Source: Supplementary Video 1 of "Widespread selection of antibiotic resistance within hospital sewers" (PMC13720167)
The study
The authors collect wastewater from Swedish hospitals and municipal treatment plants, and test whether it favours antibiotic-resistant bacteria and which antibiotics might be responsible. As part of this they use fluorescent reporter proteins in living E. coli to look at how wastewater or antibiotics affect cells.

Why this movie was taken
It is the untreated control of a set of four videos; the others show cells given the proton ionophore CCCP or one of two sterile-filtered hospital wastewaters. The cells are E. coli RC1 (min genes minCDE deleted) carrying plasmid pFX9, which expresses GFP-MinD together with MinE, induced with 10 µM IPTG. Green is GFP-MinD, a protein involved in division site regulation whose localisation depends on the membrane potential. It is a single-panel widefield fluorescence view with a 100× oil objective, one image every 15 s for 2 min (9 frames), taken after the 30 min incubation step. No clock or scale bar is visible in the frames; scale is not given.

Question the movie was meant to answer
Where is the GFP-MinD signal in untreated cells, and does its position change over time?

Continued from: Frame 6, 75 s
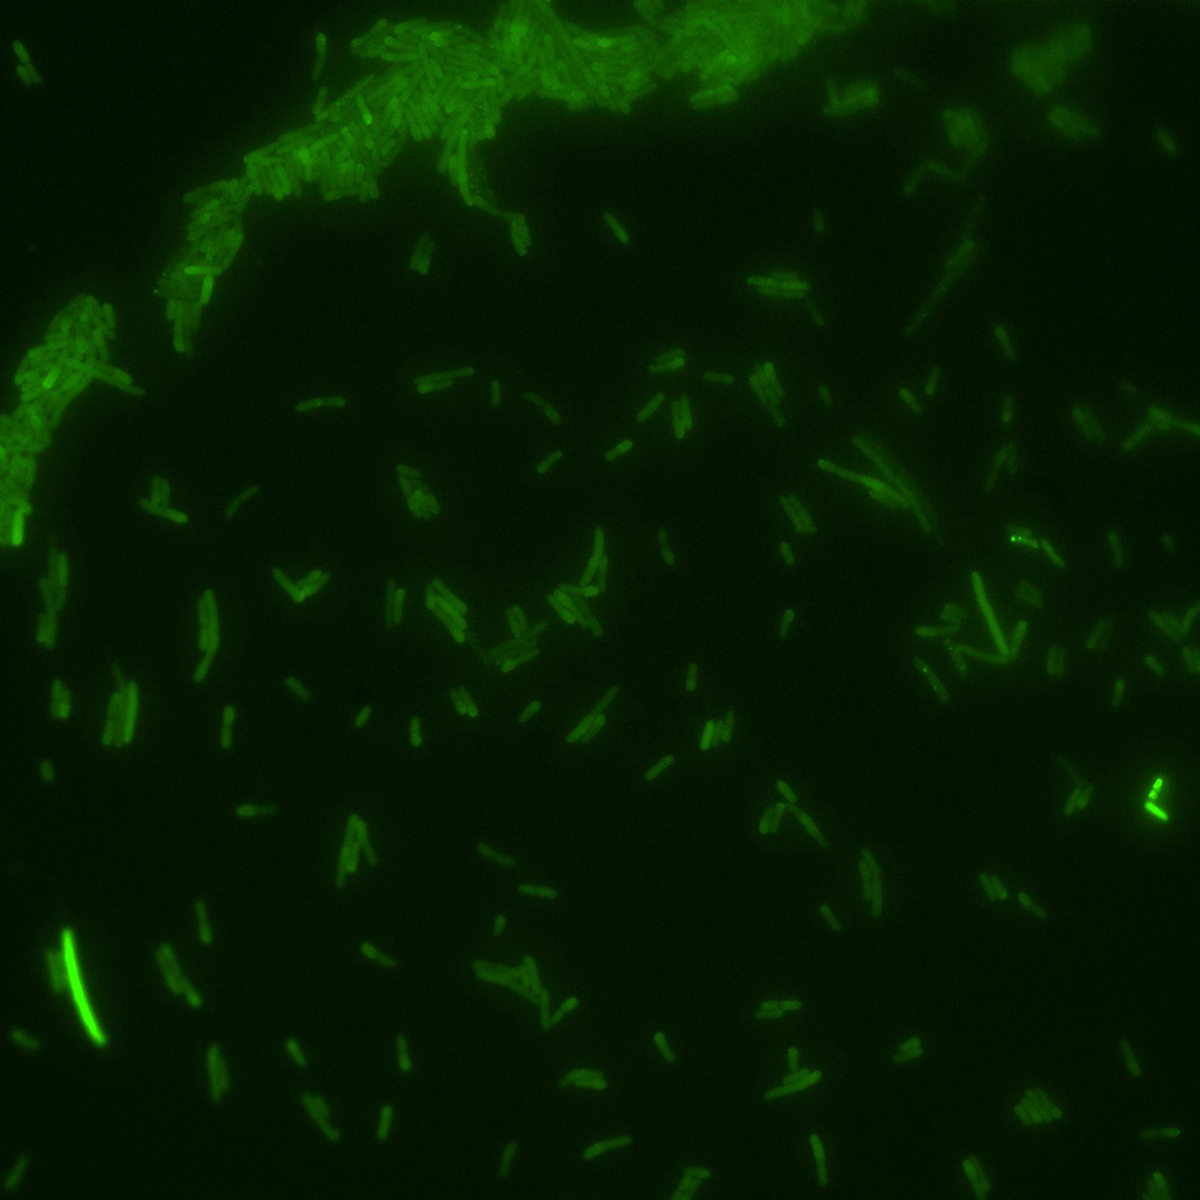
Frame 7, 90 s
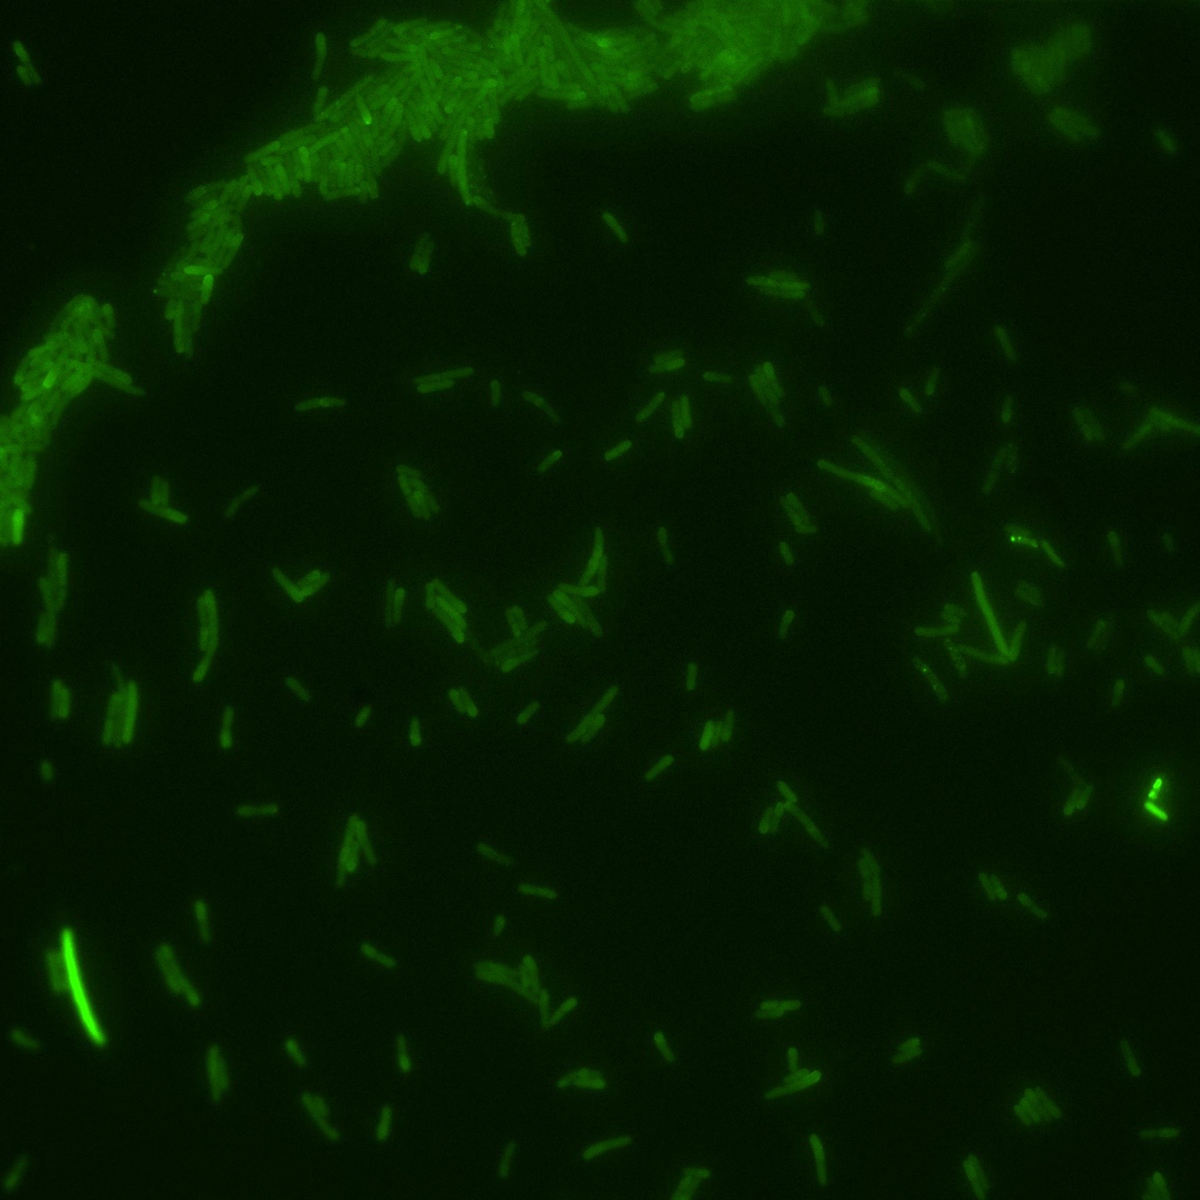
MinD caps are dispersing in some cells while they assemble in others. The bright rod at the lower end of the upper raft, nearly even at 75 s, now has MinD concentrated at its upper pole, opposite the cap it held at 45 s. The raft-tip cell has changed ends yet again, to its upper pole. An isolated rod that had kept its MinD at the upper end from 0 to 75 s now carries it at the lower end, and another in the lower left reverses within the same step. The bright rod inside the left-hand raft, by contrast, keeps the lower-pole cap it had at 75 s.

MinE is probably releasing each cap before MinD rebuilds the next, but at very different rates: the raft-tip cell reverses about every 15 s, while the slowest rods had held one pole for more than a minute. Uneven MinD:MinE ratios are one possible reason, since that ratio is known to set the period (PMC2749335). The T-shaped group's longer cell still favours its lower-right end. In the slender cell or pair, the central signal has moved across the junction to its other side, which suggests two halves a little out of step. The brightest filament and the fixed foci again show no cycling, so the control contains a non-oscillating minority even without treatment.

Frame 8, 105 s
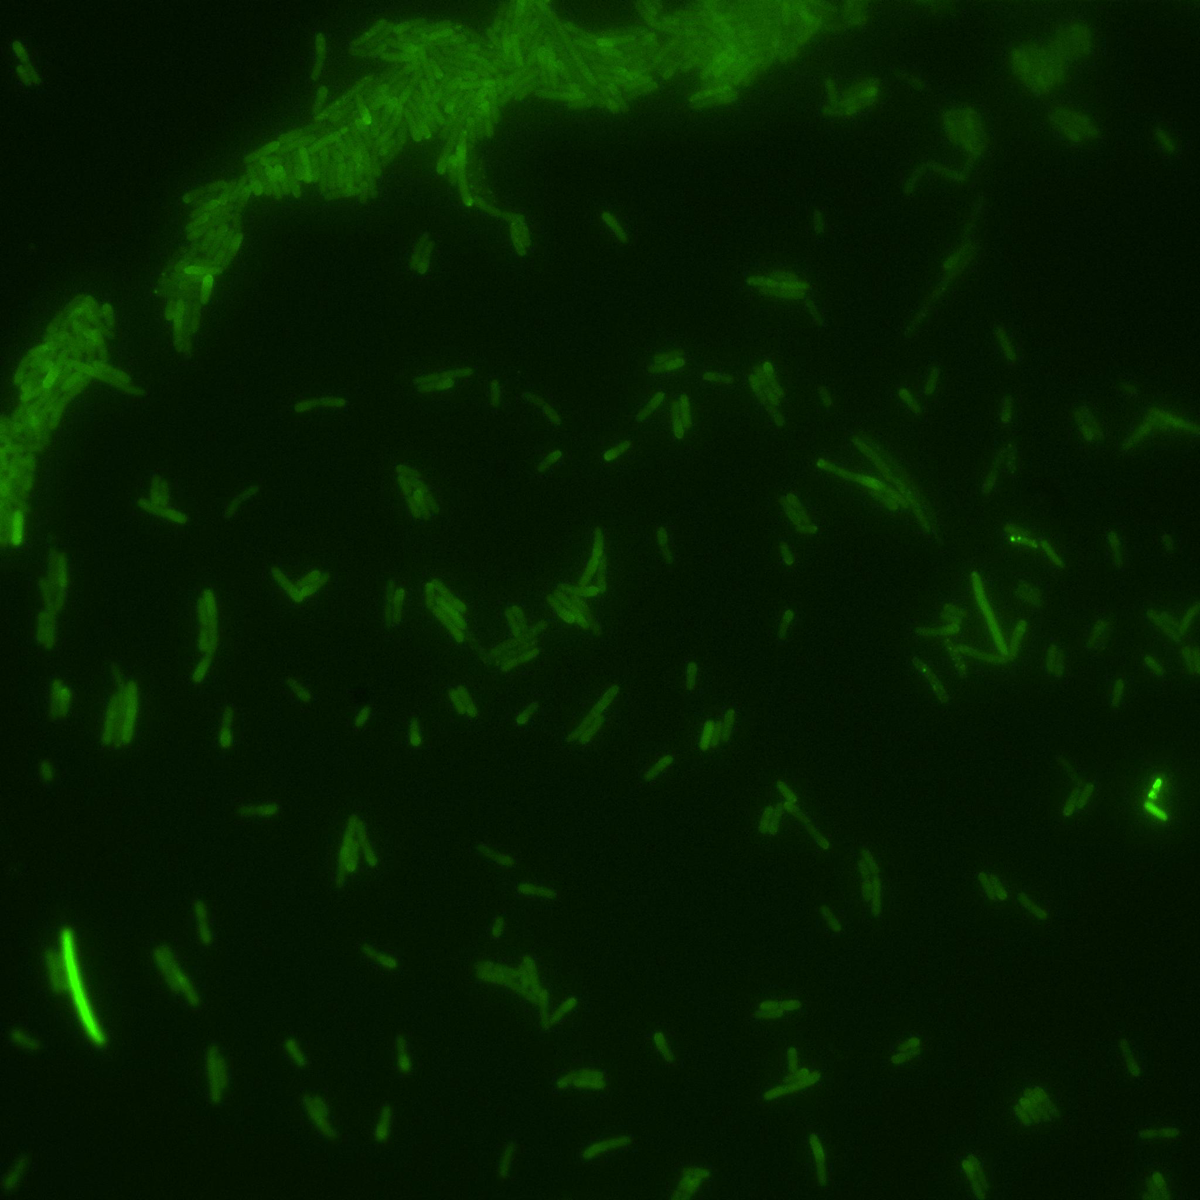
GFP-MinD leaves the junction and returns to the outer poles in the slender cell or end-to-end pair, as at 60 s. The preceding bright zone lay on one side of the junction at 75 s and on the other at 90 s. That lag fits two cells, or two halves separated by an unfinished septum, each cycling in about 45 s slightly out of step, better than a single midcell zone. A clearer multi-zone pattern appears in the long, apparently unbroken cell hanging from the upper raft: its free tip and a zone in its upper half are bright together, as they were at 60 s, with a dim stretch between. In long *E. coli*, MinD is known to form several zones about 8 µm apart (PMC2749335), with MinE probably clearing each while released MinD fills the gaps.

Elsewhere, the T-shaped group's longer cell loses part of its lower-right bias. One isolated rod that had favoured the same end from 0 to 75 s, and was even at 90 s, now has its MinD at the other end. The raft-tip cell loses its upper bias and is nearly even. The brightest filament stays nearly uniform and the compact foci stay fixed.

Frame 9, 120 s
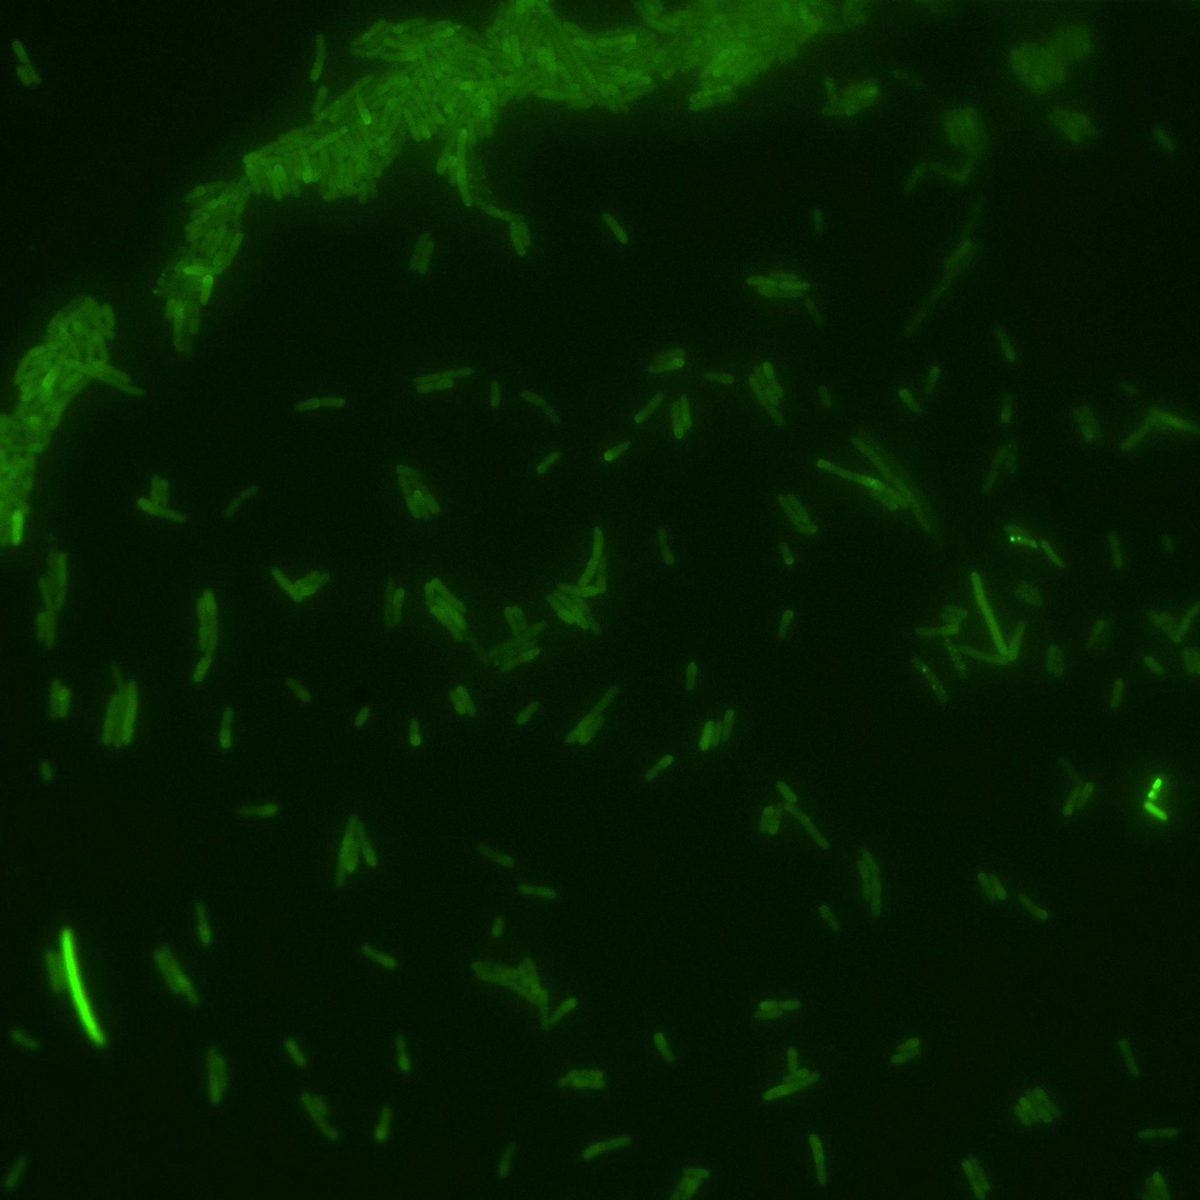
GFP-MinD is still changing ends in the final interval, so polar binding and release continue through the full two minutes without treatment. In the T-shaped group, the longer cell's brighter end switches from its lower-right to its upper-left pole, and in the lower-right cluster the longer cell's signal returns toward its lower end. The long cell hanging from the upper raft loses the cap at its free tip and brightens at its top and along its middle instead, while a bright rod within that raft completes a slow transfer to its outward-facing lower end. The slender cell or pair below the raft again gathers signal beside its junction. The raft-tip cell leans back toward its upper pole.

MinE probably keeps releasing MinD from occupied zones, and ATP-bound MinD rebinds where MinE is sparse. That requires ATP and membrane that MinD can bind, which fits energised cells, although potential is not measured directly. Over the whole movie, 38 of 45 well-separated rods changed their MinD-rich end at least once, and 17 of those only once, so cycling is common but often slow. The brightest filament and fixed foci remain unchanged in pattern. The control is therefore dynamic but heterogeneous; 15 s sampling leaves the exact period uncertain.

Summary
MinD with bound ATP dimerises and attaches to the inner membrane, MinE triggers hydrolysis and release, and freed MinD recharges and rebinds where MinE is sparse. This known cycle probably drives the redistribution seen here. At 0 s GFP-MinD was already brighter at one end in about two-thirds of isolated rods. By 15 s, caps had moved within stationary cells. The raft-tip cell, lit at both poles at 0 s, favoured its upper pole at 15 s, lower at 45 s, upper at 60 s, lower at 75 s and upper at 90 s. The longer cell in the small lower-right cluster favoured its lower end at 0 s, upper at 30 s, lower at 60 s, upper at 75–90 s and lower at 120 s. The T-shaped group's longer cell was slower, holding one end to 45 s, the other from 75 to 105 s, and the first again at 120 s. One slender pair or unseparated cell went from bright outer ends (60 s) to a bright junction (75–90 s) and back (105 s). Neighbours kept different phases, and switching continued to 120 s. Cell signal fell by roughly a fifth, probably through bleaching. The brightest filament and some foci never cycled visibly.

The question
In untreated cells GFP-MinD is usually enriched at one pole, sometimes at both ends or midcell, and some cells look nearly even at any moment. Its position changes over time: of 45 well-separated rods, 38 moved their MinD-rich end at least once in two minutes. Repeated reversals support oscillation over fixed polar accumulation. The movie answers less well how fast the oscillation is. The raft-tip cell seems to need about 30 s per cycle and the slender pair about 45 s, while 17 rods switched only once in 120 s, so their cycles are probably well over a minute. At room temperature about 40 s is typical (PMC2749335). Sampling every 15 s could disguise faster cycles, and dense packing hides most raft cells. Dependence on membrane potential needs the treated movies; in the paper's CCCP video, none of 36 rods scored the same way changed ends.

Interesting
1. The brightest filament stays nearly uniform. Excess MinD may saturate the membrane or outrun MinE, although detector saturation along much of its length could hide a pattern. Confidence is moderate for absent cycling where it is not saturated, low for the cause. Shorter exposures, an IPTG series and MinD:MinE measurements would test it.

2. Some cells on the right contain compact or speckled foci that persist from 0 to 120 s, and an evenly lit rod beside one of them loses about 60% of its signal, a third of it in the first 15 s. The foci could be aggregates, or MinD in cells that are already depolarised or dying; the fading rod could be leaking or show autofluorescence. Both matter as a background for scoring treatments. Persistence and fading are fairly certain, the causes are not. Co-imaging with a potential dye and propidium iodide, plus FRAP of foci, would help.

3. Longer cells show more than two zones. The long cell hanging from the upper raft alternates between its free tip plus an upper zone (60, 105 s) and its top plus a middle zone (120 s), which suggests multi-zone oscillation. In the slender pair the bright zone sits on one side of the junction at 75 s and the other at 90 s, so two out-of-step cells or septum-divided halves fit better than one midcell zone. Confidence is moderate for both. Imaging every 2–3 s with a membrane stain, and photobleaching one half to see whether the other loses signal, would distinguish these.

